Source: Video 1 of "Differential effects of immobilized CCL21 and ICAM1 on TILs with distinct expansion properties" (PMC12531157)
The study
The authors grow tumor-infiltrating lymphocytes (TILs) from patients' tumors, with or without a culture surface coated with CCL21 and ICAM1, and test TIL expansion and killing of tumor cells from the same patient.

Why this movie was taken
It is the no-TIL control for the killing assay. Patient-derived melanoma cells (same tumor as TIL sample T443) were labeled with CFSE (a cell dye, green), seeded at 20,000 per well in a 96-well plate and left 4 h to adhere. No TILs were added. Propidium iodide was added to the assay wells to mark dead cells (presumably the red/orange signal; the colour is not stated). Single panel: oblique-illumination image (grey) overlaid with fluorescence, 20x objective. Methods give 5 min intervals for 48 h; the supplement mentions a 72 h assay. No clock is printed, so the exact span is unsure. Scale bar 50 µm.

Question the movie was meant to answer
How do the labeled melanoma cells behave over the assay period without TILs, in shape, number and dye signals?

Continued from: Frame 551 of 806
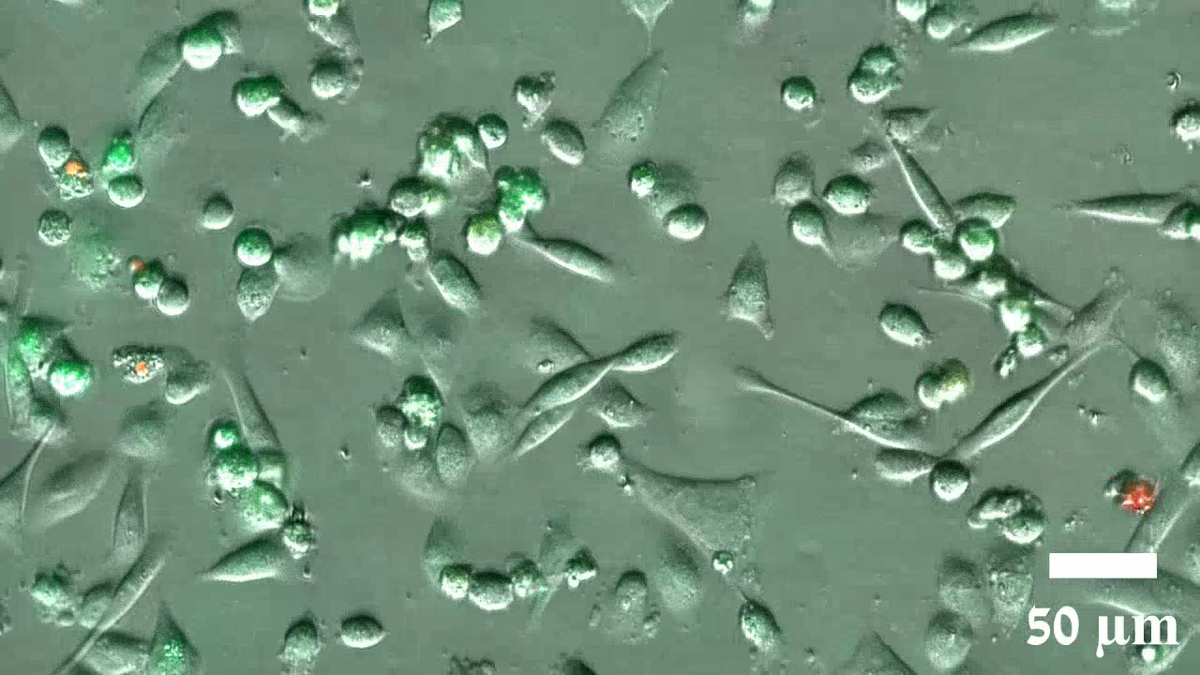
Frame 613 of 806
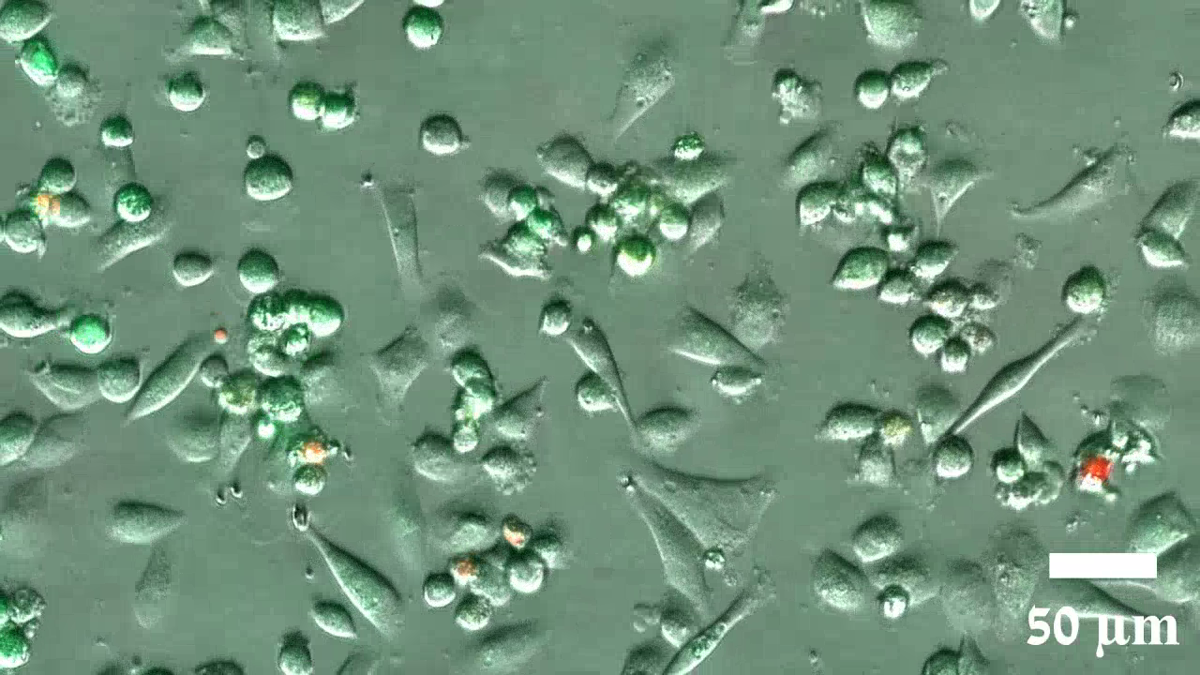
Migrating melanoma cells gather corpses and weakly attached cells into larger aggregates over this interval, about 5.2 h at 5 min per frame, while spontaneous death continues at a low level. On the left, a spread CFSE-labelled cell meets the granular PI-positive remnant and carries it about 50 µm in roughly 2 h into a growing mass of CFSE-bright cells. A small PI-positive fragment that travelled with them is dropped and stays almost still on open substrate, so surface adhesion, rather than engulfment, probably held that piece.

Below centre, one sibling remnant becomes PI-positive within about 20 min, and the other probably does so about 20 min later as a neighbour picks it up. That is roughly 6.5-7 h after they began to bleb, so membrane failure came late in an established death. Neighbouring cells later collect both into a cluster. Left of centre, a CFSE-labelled granular cell also gains PI about an hour in and is drawn toward the growing mass. The central aggregate shifts right, and the long spindles at right give way to rounder clusters.

A coarsely blebbed mass settles against the lower-right corpse but excludes PI; it may be apoptotic, though its origin is unclear.

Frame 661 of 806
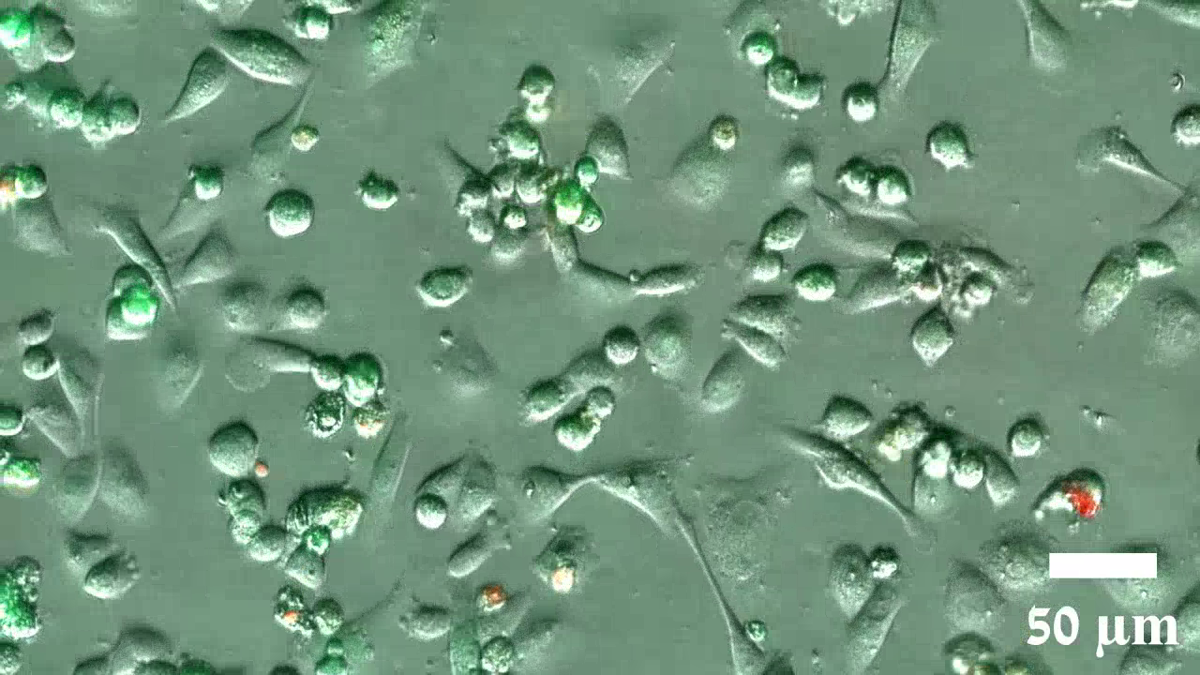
The melanoma cells keep pulling apart and rebuilding aggregates over this interval, about 4 h at 5 min per frame, with only slight signs of further death. On the left, the large CFSE-bright mass separates: one part follows spread cells inward, while the other moves down with the PI-positive corpse. The small PI-positive fragment I described as dropped is collected by the first part, then ends beside a round cell below, so its attachment was reversible; this handover again favours surface adhesion over engulfment. Below centre, the two PI-positive bodies also move apart with different neighbours.

The central aggregate divides and rejoins within about 2 h. Near it, a small CFSE-labelled body takes on a weak PI signal about 2 h in, possibly a new membrane failure, and later lies against a pale spread cell.

At right, a spindle withdraws from a CFSE-labelled round cell, which then elongates, so it was still able to spread. The blebbed mass beside the lower-right corpse leaves; the corpse barely moves.

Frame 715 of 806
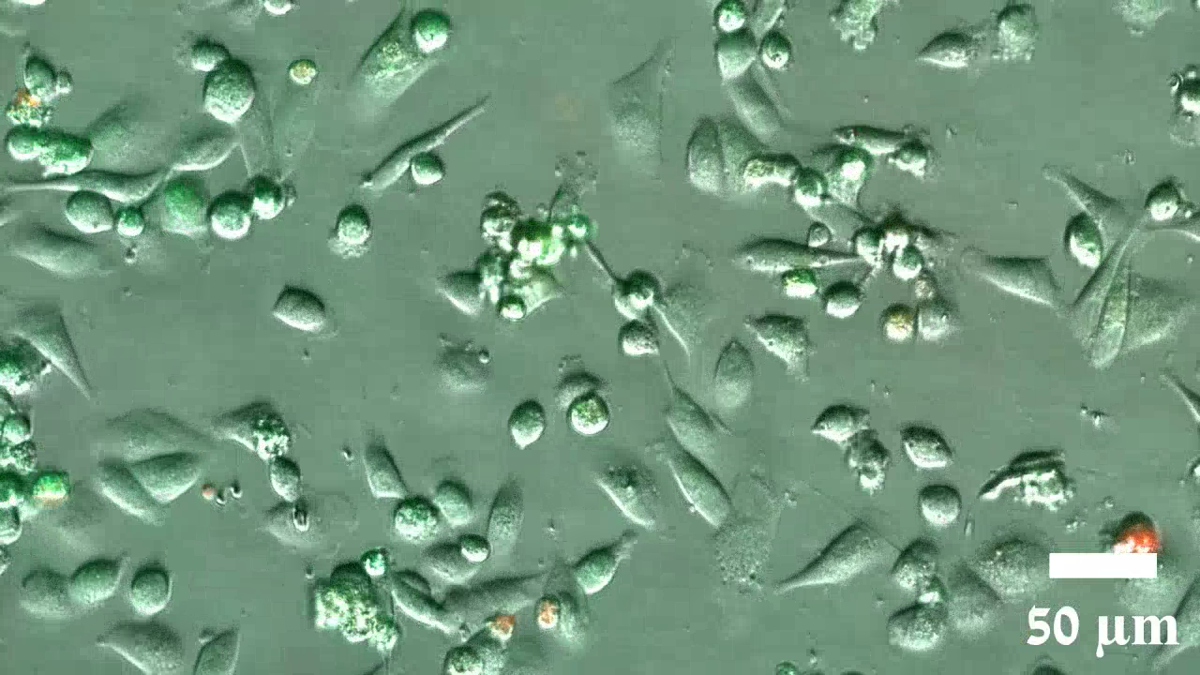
The melanoma cells keep spreading, overlapping and passing dead material between them over this interval, about 4.5 h at 5 min per frame, without a clear rise in death. On the left, two CFSE-labelled cells already in contact pile up until they pass for one oversized round cell, then part within about an hour and flatten. Their merged outline is therefore overlap between neighbours, not mitotic rounding, and no division is confirmed in this interval.

The small PI-positive fragment beside them first travels roughly 50 µm with a round cell, then shifts partly back and is left on the substrate, again favouring reversible adhesion. At right, a weakly PI-stained body passes from the lower cluster to the upper one, and the bright lower-right corpse moves about 30 µm.

Near that corpse, the breaking-up lower cluster leaves a crumpled, refractile mass that stays PI-negative for over 2 h: probably dying cells with intact membranes, or nucleic-acid-poor remnants. Below centre, the two separated PI-positive bodies lie close again.

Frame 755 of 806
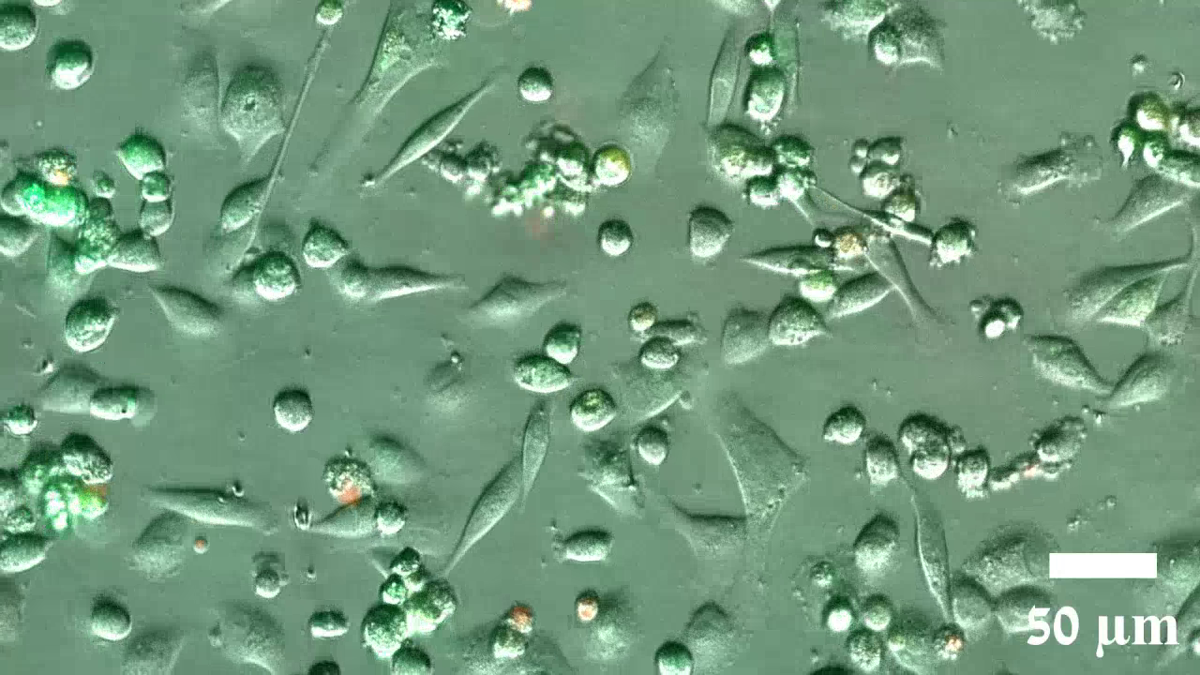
Spontaneous death becomes slightly more visible among the melanoma cells over this interval, about 3.3 h at 5 min per frame, while most still exclude PI and keep migrating. At lower left, the granular CFSE-labelled mass riding on a tapered cell gains a focal PI signal within about 40 min, keeps it, and ends as a compact, granular PI-positive body. This fits membrane failure in a cell already dying; the small PI-positive fragment nearby stays separate, so it is not the source. The round cell below the mass touches it without taking up PI.

Below the central aggregate, a smooth round CFSE-labelled cell turns PI-positive within about 10 min, about an hour in, without visible blebbing just beforehand. A round body on a spread cell at lower right also becomes weakly stained soon after. The crumpled mass at lower right develops faint PI-positive spots about halfway through, then is drawn into a string of remnants between cells. That supports dying cells whose membranes failed late over the nucleic-acid-poor alternative.

The bright lower-right corpse leaves across the right border, so it was not cleared. The central aggregate loosens into granular material with a faint PI signal beneath it, whose source is unclear.

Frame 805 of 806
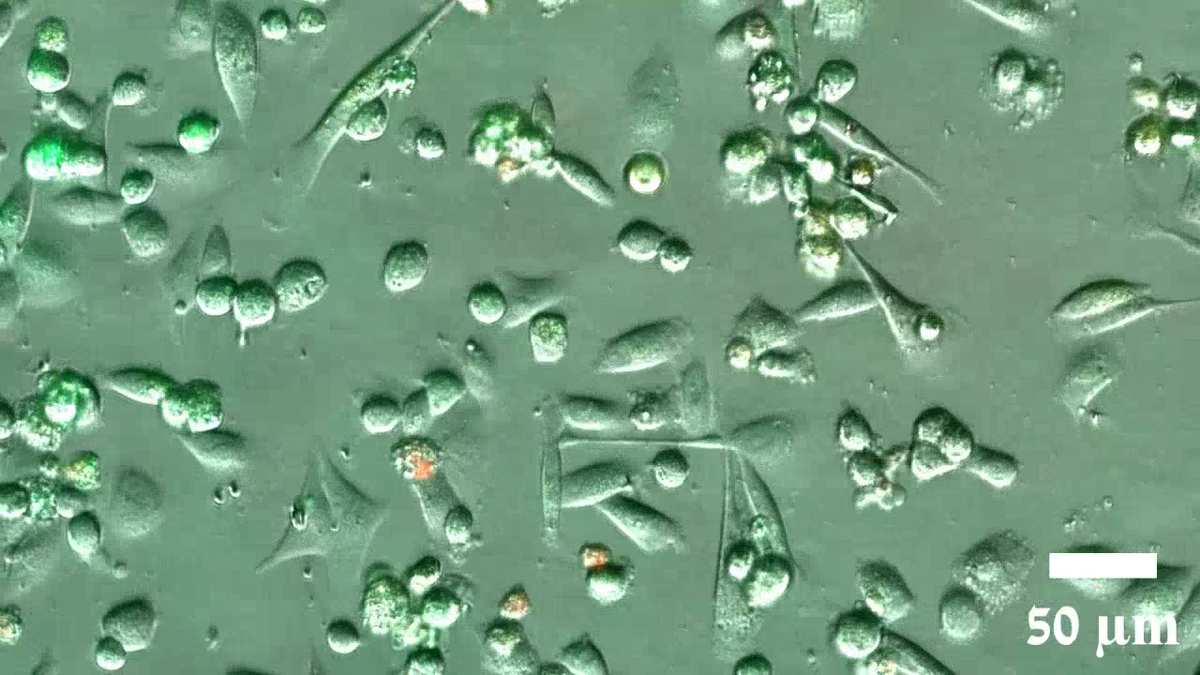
The melanoma cells end the recording (about 67 h in, at 5 min per frame) still migrating, forming contacts and mostly excluding PI, so this culture shows sporadic death but no collapse without TILs. Over this last interval, about 4.2 h, the central aggregate tightens around a PI-positive body that moves with it, so the faint signal noted earlier probably came from a corpse held inside. On the left, another corpse travels beside CFSE-bright cells and leaves across the border; it was not cleared.

Living cells still generate traction. The CFSE-labelled spindle at upper left stretches a long tail, then loses it within about 45 min, while cells below centre hold a taut process about 75 µm long. The remnant string at right breaks and packs into compact clusters.

Below centre, the PI-positive body sits on a round cell that stays PI-negative, so contact with a corpse does not quickly kill. CFSE remains very uneven among living cells, probably reflecting uneven loading, division and turnover.

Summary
Melanoma cells adhere, pull on the substrate and one another, divide and sometimes die, all without TILs. CFSE bound to intracellular proteins marks them, and PI enters only once the membrane fails. Times assume 5 min per frame.

At the start, sparse cells were mostly spread, with some CFSE-bright round cells perched on them. Within about 14 h (frame 175), clear divisions and isolated deaths coexisted, including a dividing cell whose two daughters both blebbed. By 27 h (frame 325) the field was fuller, with several PI-positive bodies, some carried in from outside. From about 37 h (frame 441), motile cells gathered round cells and corpses into aggregates that repeatedly split and rejoined, presumably as traction competed with cell-cell adhesion. New PI-positive bodies kept appearing, including around 43-47 h and 60-62 h, often from material already blebbed or granular. At about 67 h (frame 805), most cells still excluded PI; spindles and taut processes remained, alongside more round clusters than at the start. Corpses were carried or left in place, with no clear clearance.

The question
The movie answers this partly. Without TILs, the cells keep changing between spread, spindle and round shapes and increasingly cluster (frames 1, 441, 661, 805). The area they cover rises by roughly 40% by about frame 325, then nearly levels off and does not empty. Clear divisions (frames 73-87, 155-171, 453-471) support proliferation, but several apparent doublets were only cells touching, and border crossing and clustering prevent a firm growth rate. PI-positive bodies become more common but remain a minority (frames 1, 325, 805), so spontaneous death is low and sporadic. CFSE persists but weakens: the brighter part of the cell signal falls about threefold above background. It stays uneven, and the rising background means display scaling or released dye prevents a strictly quantitative reading. TIL killing itself needs the matched co-culture.

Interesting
Some deaths follow division directly. In two lineages (frames 73-103 and 453-485), a cell rounded, cleaved, and both daughters blebbed within about 30-75 min. Inherited damage, a faulty mitosis, or stress from dye and light could explain it. The sequence is clear, but two cases give no rate. Comparing unlabelled or unilluminated cells, with a histone reporter to score mitotic errors, would separate these.

PI lags behind death. The same siblings became PI-positive about 5 h (frame 163) and probably 6.5-7 h (frames 553-559) after blebbing began, so PI counts miss early death. I am confident of the first pair and moderately sure of the second, because one remnant moved as it stained. One smooth round cell stained without visible blebbing just beforehand (frames 715-727), so the delay varies. Annexin V and a caspase-3/7 reporter alongside PI would measure it.

Living cells transport corpses. PI-positive bodies travel with neighbours, are dropped and are collected again (frames 551-715). Transport is clear; surface adhesion is probable, since handovers argue against engulfment. Confocal imaging with a pH-sensitive corpse label would separate the two, and blocking phosphatidylserine or integrin binding would test the mechanism.

Some CFSE-bright round cells persist PI-negative far longer than the roughly one-hour mitotic rounding seen here, and others spread later (frames 1-277, 441-505). They could be weakly adherent but viable, or stressed by dissociation or labelling. Tracking sorted round cells with a cell-cycle reporter would test this.

